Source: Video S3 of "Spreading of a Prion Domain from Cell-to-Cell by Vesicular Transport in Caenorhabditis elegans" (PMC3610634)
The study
The authors express the prion domain (NM) of the yeast protein Sup35, fused to YFP, in body wall muscle cells of the nematode Caenorhabditis elegans (unc-54 promoter). They compare three versions that differ in the number of oligopeptide repeats: NM, RΔ2-5 (repeats 2 to 5 deleted) and R2E2 (repeat 2 extended two times), and test what each does to the animals.

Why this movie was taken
It is part of the basic description of the transgenic lines, one of three matching movies, one per version. This one is the R2E2m::YFP line. Twenty L1 larvae were put on a fresh plate with a bacterial lawn and grown for four days at 20 °C before filming; wild-type L1 larvae normally become adults and have progeny in this time. It is a single greyscale light view of the plate; no fluorescence is shown. It was recorded for 30 s at 2.8 frames per second (84 frames, about 0.36 s apart). No scale bar or clock is printed, and the scale is not stated.

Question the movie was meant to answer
What do the animals on the plate look like after four days, how many are there, and how do they move?

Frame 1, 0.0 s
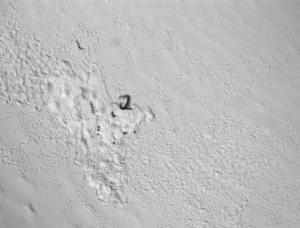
The system is the worm's motor apparatus. *C. elegans* crawls using 95 body wall muscle cells in four lengthwise strips; motor neurons contract the dorsal and ventral strips in alternation, sending bends along the body. Here the unc-54 myosin promoter makes those muscles produce R2E2 NM::YFP. In yeast, extending the Sup35 repeats favours prion assembly, so the line asks whether a more aggregation-prone domain harms muscle, growth and reproduction. Without fluorescence, this view can show only the consequences for the animals, not the aggregates.

After four days, twenty healthy larvae should have become adults among many progeny, but this field is sparsely populated. One large, dark animal lies tightly curled at the edge of a disturbed patch of lawn, a posture unlike the open sinusoid of a crawling worm. A far smaller, thin animal lies apart from it, probably a young or stunted larva. Compact dark bodies near the curled worm are small enough relative to it to be eggs, which would make it a fertile adult, though debris is possible. Other animals may be off-field or hidden in the lawn. The curl could reflect muscle dysfunction or simply a turn; only the coming frames can tell whether it crawls away.

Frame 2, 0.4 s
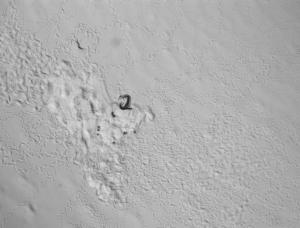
The curled worm shows no crawling over this interval: its body keeps the same tight bend in the same place, and the small, thin animal shows no clear displacement or change of bend either. The compact bodies in the disturbed lawn are also fixed, as eggs or debris would be.

This is weak evidence for a motor defect. In wild-type adults crawling on food, a body bend takes roughly two to three seconds, so 0.4 s covers only a fraction of a cycle, and well-fed worms often pause while they feed. The held curl could mean that muscle on the inner side stays contracted, that muscle weakened by R2E2 NM::YFP cannot drive the next bend, or simply that the animal is resting. A posture held through several bend periods would make an ordinary mid-turn pose unlikely, but would not by itself separate paralysis from quiescence.

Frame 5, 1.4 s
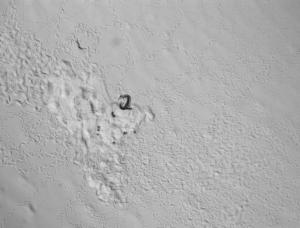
The small, thin animal shows the first sign of muscle activity. By 1.4 s one of its ends has pushed slightly further outward as a thin tip, while the rest of its body stays in place. Compact bodies that are just as dark keep their shape, so movement is a better explanation than compression, though the step is still small. A worm probing with its head before moving could look like this, but head and tail cannot be told apart here.

The curled worm sends no bend along its body, and its coil stays where it was. A wild-type worm crawling on food would probably have shifted its bends noticeably by now. Only the thin free end at the open side of its loop shifts, by well under a body width, which hints that this animal is alive too. No other animal enters or emerges from the lawn, so the active brood expected around healthy adults is still not evident in this field.

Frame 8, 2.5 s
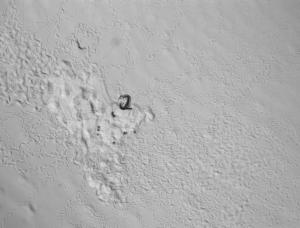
The small animal is using its body wall muscle. The tip that began to extend by 1.4 s reaches further at 2.5 s, moving steadily rather than flickering, while its other end has hardly moved. This is what a worm would show if one end led and the body had not yet followed. Death is therefore unlikely for this animal, and R2E2 NM::YFP has not abolished contraction in it.

The curled worm has held its coil for 2.5 s, about the length of one body bend in a wild-type adult crawling on food, and no bend has travelled along it. An ordinary mid-turn pose is becoming less likely. Its thin free end still shifts slightly at the open side of the loop, so some muscle there probably works although the coil does not open. Impaired muscle and quiescence both remain possible, and pharyngeal pumping cannot be resolved at this scale. Nothing else on the lawn moves, and no active brood has appeared.

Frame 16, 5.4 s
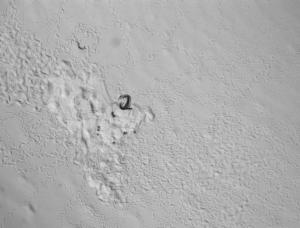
The small animal now bends and begins to slide. Between 2.5 and 5.4 s its extended tip turns up into a hook, and the opposite end starts to draw in along the line of the body. The bend in between stays at the same place on the agar. In crawling worms the body likewise threads through bends that stay nearly fixed on the surface, so this resembles a very slow piece of crawling. Its muscles can therefore contract in some coordination, but move it by only a small fraction of its length.

The curled worm holds its coil and projecting end through 5.4 s, roughly two body bends of a wild-type adult crawling on food. Its thin free end comes back toward its first position by about 4.7 s, a shift of less than a body width. The rest of the coil shows no alternation of dorsal and ventral contraction, which could reflect muscle damaged by R2E2 NM::YFP or quiescence. The compact bodies remain fixed, and no other larvae are seen moving.

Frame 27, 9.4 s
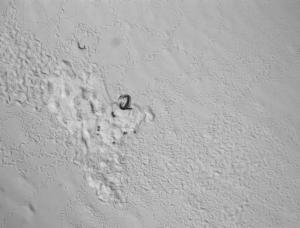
The small animal completes a slow slide along its own body line. From 5.4 s to about 9 s its trailing end draws in further while the leading end curls into a deeper hook, turning the shallow curve into a J. In all, the trailing end has moved by about an eighth of the body length, far slower than an active larva would normally crawl. Muscle carrying R2E2 NM::YFP may generate too little force or too few repeated bends for normal speed, but a sluggish larva near a moult could also move this slowly.

The curled worm keeps its coil and projecting end, which have now lasted 9.4 s, time for about three or four body bends in a wild-type adult crawling on food. It neither tightens nor relaxes the coil as a whole.

The obvious disturbance of the lawn stays confined to the patch beside the curled worm, and no fresh track forms. Limited roaming over the four days would fit this, though handling of the plate could also have made the patch.

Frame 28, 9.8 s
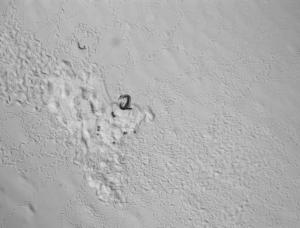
Neither animal moves over these 0.4 s. The small animal pauses in the J shape it reached by its slow slide, and the curled worm keeps its coil and projecting end. A pause this short does not separate weak muscle from quiescence.

The animals' relative sizes say more about growth. Traced along its coil, the large worm is roughly two to two and a half times as long as the small one and ten to thirteen times as long as the smaller compact bodies; the overlap in the coil makes this uncertain. A wild-type adult is about 1 mm long, a newly hatched L1 about 0.25 mm and an egg about 0.05 mm. An adult of normal size should therefore be four times as long as an L1 and twenty times as long as an egg. If the small animal is an L1 and the dots are eggs, the curled worm is nearer half to two thirds of adult length, probably a late larva or a stunted adult. The largest adult in the matching RΔ2-5 movie is also 1.6 to 2 times as long in the frame, which agrees if the magnification was the same. Without a scale bar, this stays a guess.

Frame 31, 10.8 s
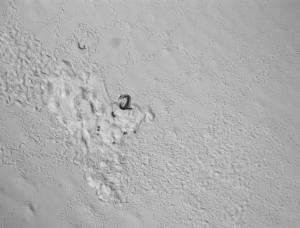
Both animals rest over this second. The small one stays in its J shape after the slide of the preceding seconds, without a second bend, and the large one keeps its coil and projecting end.

A slide followed by a pause bears on the cause. Wild-type larvae on food usually send bends along the body one after another, so one slow slide and then stillness is unusual for an active larva. A larva can, however, be largely quiescent for a couple of hours in the lethargus before each moult, when bouts of stillness alternate with bouts of motion and one bend often persists (PMC4099128). Lethargus could therefore explain the small animal, and also the large one if that is a late larva rather than an adult. A shared cause, such as muscle impaired by R2E2 NM::YFP, would account for both, but two animals are too few to exclude separate causes.

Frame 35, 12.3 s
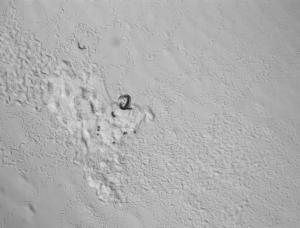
The curled worm still does not crawl: its coil and projecting end stay in place through 12.3 s. A faint change appears inside the loop from about 11.9 s, beside the turn next to the projecting end. It is small but could be the start of a local flexion that leaves the coil closed. The small, thin animal stays paused in its J shape, and no other larva appears on the lawn.

Immobility need not mean that the curled worm cannot feed. The unc-54 promoter drives R2E2 NM::YFP in body wall muscle, whereas pharyngeal muscle uses other myosins and should largely escape expression. A worm unable to crawl could probably still pump in bacteria within reach of its mouth, but could not travel to fresh lawn. Pumping is too small to see here, so this remains a guess.

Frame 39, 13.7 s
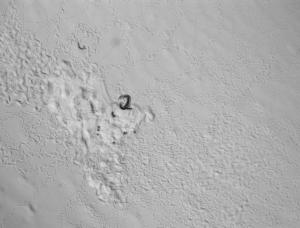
The curled worm flexes slightly within its coil. Between about 12.7 and 13.7 s the turn beside the projecting end shifts inward by a small fraction of the body width, while the projecting end itself and the compact bodies stay fixed. The shift builds over several frames, as a weak local contraction would, and opens the coil no further. The small animal keeps its J shape.

The lawn away from the disturbed patch is quiet, with no larva pushing through it. Crawling adults usually press sinuous tracks into a lawn, and a growing brood soon criss-crosses it; the lawn in the matching NM movie is covered by such tracks, yet no clear ones show here. This hints that few animals have roamed this area during the four days, as weak muscle, poor growth or low fertility under R2E2 NM::YFP could each cause. Tracks may be too faint to see at this resolution, and the rest of the plate is out of view.

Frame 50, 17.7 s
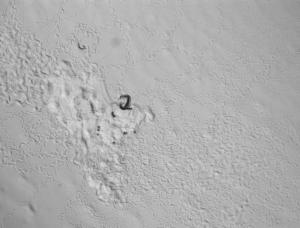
The curled worm's small flexion relaxes: by about 16.6 s the turn beside its projecting end is back near its earlier place. No locomotor wave follows, and through 17.7 s, time for roughly six to eight body bends in a wild-type adult crawling on food, the coil neither opens nor slides along its own path. A held coil need not mean that the inner muscles are locked in contraction. The thin water film on agar presses a worm to the surface, so slack muscle could probably leave most of it in its last posture. The small local flexion makes death unlikely, but rigid and flaccid weakness under R2E2 NM::YFP still cannot be told apart, nor either from quiescence.

The small animal's hooked end curls slightly tighter from about 15.9 s and its trailing end draws in a little more, taking it to the furthest point of its slide. The compact bodies stay fixed, and no other larva crawls into view.

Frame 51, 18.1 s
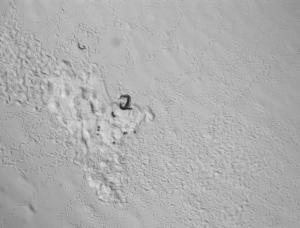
The thin free end of the curled worm is drawing back at the open side of its loop over these 0.4 s, by much less than a body width, while the coil and projecting end stay fixed. A shift of the tip alone could be a small head movement or a tail contraction; the two ends cannot be told apart here. The small animal still holds its hooked shape at the far point of its slide. No larva moves through the surrounding lawn.

The lawn itself bears on the cause. Textured growth that is probably bacterial still extends well beyond the disturbed patch, with food apparently within a short crawl of both worms. Simple starvation is therefore a less likely reason for their sluggishness or for the small animal's size, unless a worm that barely crawls has exhausted the food at its mouth. Muscle impaired by R2E2 NM::YFP remains a reasonable explanation, but quiescence is still open.

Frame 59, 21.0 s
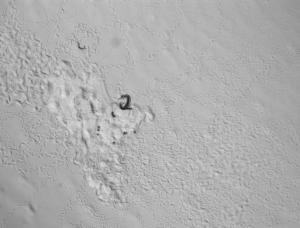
Both worms move locally in this interval, though neither crawls. The curled worm's thin free end draws back by about a third to a half of a body width between 17.7 and 19.5 s and stays withdrawn through 21.0 s, while the rest of its coil holds. The small animal begins to undo its slide: its hook loosens and its far end pushes out again along the same line. Equally dark compact bodies do not change, so these are real movements. The two began at nearly the same time, so a shared stimulus such as a vibration is possible, as is coincidence.

Crawling is not the only job of these muscles. In wild-type worms on food, the defecation programme contracts the body wall muscles about every 45 to 60 s (50 to 60 s in PMC4657007), first at the tail and then at the front. The withdrawn tip cannot be identified as head or tail, so it cannot be assigned to this programme. It does suggest that some muscle bearing R2E2 NM::YFP can still shorten, even though the coil does not open.

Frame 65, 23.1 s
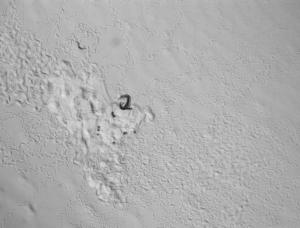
The small animal is sliding back the way it came. By 23.1 s its hook has opened into a shallower diagonal curve, and its far end has pushed outward again along the line it had left. Both ends shift in the same sense along the body while the bend between them stays put on the agar, as when a worm threads backward through its own track. Its muscles can therefore drive motion in either direction, but only slowly and over a small part of its length. This points to weak or poorly sustained locomotion rather than complete paralysis in this animal.

The curled worm's thin free end moves out again from about 21.3 s, reversing much of its earlier withdrawal, with no bend or sliding along the rest of the coil. The two animals may differ in how severely R2E2 NM::YFP affects them, but a quiescent posture remains possible for the large one.

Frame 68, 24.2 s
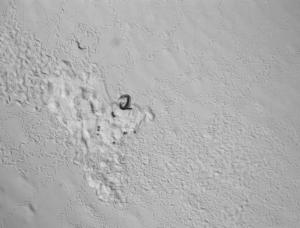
The small animal continues its backward slide through 24.2 s. Its hook is almost gone and its far end has nearly regained the reach it had at the start, so the shape is again a shallow curve with one straight tip. One slow shift out and one slow shift back are a much-reduced form of crawling, with no train of bends following.

In wild-type worms, each bend is thought to be passed backward partly because motor neurons sense the curvature of the region just ahead. If muscle carrying R2E2 NM::YFP generates too little force to curve the body fully, a bend could probably die out locally, as it may have here. A resting larva that shifts briefly would look similar.

The curled worm neither opens nor slides along its coil. Its thin free end is still creeping outward after its withdrawal, and the compact bodies remain fixed.

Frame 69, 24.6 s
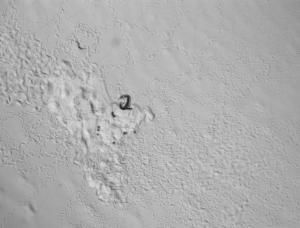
The small animal reaches the end of its backward slide, with only a slight further change over these 0.4 s and no new bend. The curled worm keeps its coil and projecting end, with at most a small outward creep of its free tip. No larva crosses the lawn away from both.

The compact bodies stay the same in number and place. The unc-54 promoter is also active in the vulval and uterine muscles that expel eggs, so R2E2 NM::YFP could impair laying as well as crawling. If these bodies are eggs, those muscles worked at some point in some mother, and their scatter close to the coil would fit one that moved little while laying. The curled worm can be that mother only if it is an adult, which its size leaves doubtful. Wild-type adults lay in bursts roughly 20 minutes apart (PMC2887794), so seeing no egg laid in under 25 s says nothing about laying now.

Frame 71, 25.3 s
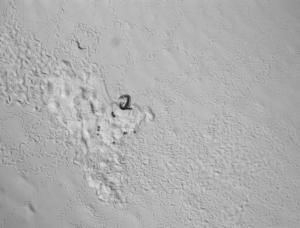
The small animal comes to rest over these 0.7 s. It has returned nearly to the shallow, straight-tipped curve it held before its slide, so the whole excursion brought it no net distance. The curled worm keeps its coil and projecting end, and its free tip finishes most of its outward return.

The unchanging main coil has a mechanical side. A worm's muscles work against a pressurised body and an elastic cuticle, which tend to straighten it when muscle relaxes. Holding a tight coil therefore probably takes either sustained tension in the inner muscles or adhesion by the water film, as suggested at 17.7 s. In wild-type larvae resting before a moult, held bends are kept by active contraction (PMC4099128). The coil shows no recoil toward a straighter shape, but nothing here separates tension from adhesion, or muscle impaired by R2E2 NM::YFP from quiescence.

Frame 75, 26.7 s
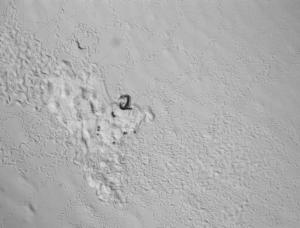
Neither worm moves over these 1.4 s beyond slight shifts at the tips. The small animal rests in the shallow curve to which its backward slide returned it, and sends no second bend. The curled worm keeps its coil and projecting end, and no larva crosses the lawn. A long pause after one small excursion fits muscle that works but seldom or weakly, or a larva in a quiescent bout.

The unc-54 promoter switches on when muscle differentiates in the embryo, so R2E2 NM::YFP was probably present throughout larval life. If it harmed muscle early, it could limit feeding range and growth as well as crawling, which would fit a founder still small after four days. The larger worm would then have grown further despite the same transgene, implying that severity varies between siblings. The small animal could equally be recent progeny.

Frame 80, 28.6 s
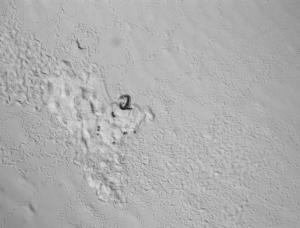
Both worms rest over these 1.9 s. The curled worm keeps its coil and projecting end, and the small animal stays in its shallow curve, with no second slide after the one that ended near 25 s.

The large worm has now gone 28.6 s without a locomotor wave, time for roughly ten to fourteen body bends in a wild-type adult crawling on food, although its free tip and one turn of its coil have flexed slightly. The small one has shuttled about a sixth of its length and back. The matching movies differ sharply: RΔ2-5 fills the field with dozens of crawling adults and larvae, and NM shows a few animals, the largest travelling about 0.7 of its length in 28 s. That ranking fits R2E2 NM::YFP impairing movement, growth and reproduction most, but one field per line cannot count the survivors of twenty founders. Expression level could also contribute, since extra copies of the unc-54 myosin gene alone slow worms (PMC5268365). A touch test would help separate weakness from quiescence.

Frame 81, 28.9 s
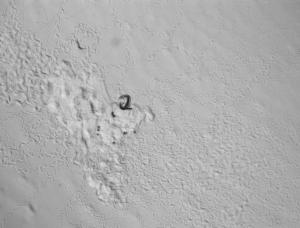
Neither worm's body wall muscles produce a visible bend over these 0.3 s. The large animal keeps its coil and projecting end, and the small one rests in its shallow curve. No larva moves through the lawn beyond the disturbed patch. The interval adds almost nothing; given their earlier local movements both worms are probably alive, with impaired muscle or quiescence keeping them where they are.

My earlier notes grouped the compact bodies too readily as possible eggs. The smaller dots are about a tenth to a thirteenth of the curled worm's length, larger than an egg beside a full-sized adult, but right if that worm is only half to two thirds of adult length. The elongated body closest to it looks about twice too long for one egg. It could be touching eggs, a curled young larva or debris. It is motionless too, so even if it is a larva, it gives no evidence of active progeny.

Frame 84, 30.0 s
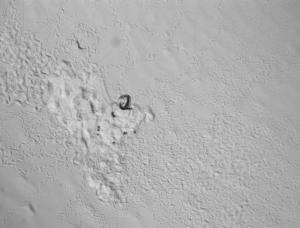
The film ends with both worms at rest. Through 30.0 s the curled worm keeps its coil and projecting end, and the compact bodies stay fixed. The small animal keeps the shallow curve to which it returned by 25 s, close to its posture early in the film. Its slow slide out and back therefore produced no net travel, and no train of bends formed in either animal.

After four days, this field holds one large, coiled worm, one far smaller animal and no active progeny. Both made small movements, so their muscles are not wholly inactive. Muscle carrying R2E2 NM::YFP may be too damaged to drive normal bending: a review of this C. elegans model reports that R2E2 aggregates are highly toxic and affect muscle sarcomeres and mitochondria (PMC7464663), but neither is visible here. Poor crawling could then limit feeding and growth, while weak egg-laying muscle could limit progeny. Sluggishness alone cannot separate weak muscle from quiescence.

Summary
Crawling in *C. elegans* needs dorsal and ventral body wall muscles to contract in alternation, so that bends travel along the body. In this line those muscles carry R2E2 NM::YFP, and neither visible worm sent a train of bends along its body in 30 s. Both nevertheless moved a little. The small worm pushed out one end from about 1 s, slid along its own body line by roughly a sixth of its length, and curled that end into a hook by about 9 s. It held this until about 18 s, then slid back by about 25 s and rested, with almost no net travel.

The large worm stayed coiled in one place, through time for roughly ten or more body bends of a wild-type adult crawling on food. Its thin free end shifted slightly in the first 5 s, and one turn of the coil flexed between about 12.7 and 16.6 s. The free end drew back by a third to a half of a body width from about 17.7 s, and moved out again from about 21.3 s. Equally dark compact bodies kept their shape and place throughout, so compression does not explain these movements. Both worms are therefore probably alive, with muscle that works locally and weakly. Muscle damage could limit crawling, feeding and growth, though neither aggregates nor muscle structure is visible.

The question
The movie answers partly. This field holds one large, dark, tightly coiled worm, one much smaller, thin worm and a few compact bodies that may include eggs. No active brood is visible. The matching RΔ2-5 movie shows dozens of crawling adults and larvae, and the NM movie a few animals, the largest covering about 0.7 of its length in 28 s. If all three were filmed at the same magnification, which is not stated, the coiled worm is only about half to two thirds as long as the largest RΔ2-5 adult, and the small one is about L1 size. The reading fits severely reduced movement, and probably poor growth and fertility, most marked in the line with extended repeats. One field per line cannot count survivors of twenty founders, and blaming the repeats requires similar expression in the three lines.

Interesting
1. The small worm slides slowly out and back along its own track instead of crawling on. Muscle may contract while force or repetition of bends fails, though a resting larva could look similar. Confidence is high that it moved, low about the cause. Faster, magnified filming with touch tests, plus muscle calcium imaging, would separate failed excitation from failed contraction.

2. The small worm's return and the large worm's tip withdrawal begin within about a second of each other, near 18 s. A shared stimulus such as vibration could have prompted both, or it is coincidence, since the plate itself does not shift. Confidence is low. Controlled taps on the plate would test whether these animals sense and respond but cannot escape.

3. The two worms differ greatly in size, and compact bodies lie close to the coil. The small one could be a founder that stopped growing, or recent progeny; the bodies could be eggs or debris, and the coiled worm may be too small to have laid them. Confidence is low. Following singly housed L1 larvae daily, with aggregates scored in each and eggs counted at higher magnification, would show whether aggregate load predicts growth and laying.

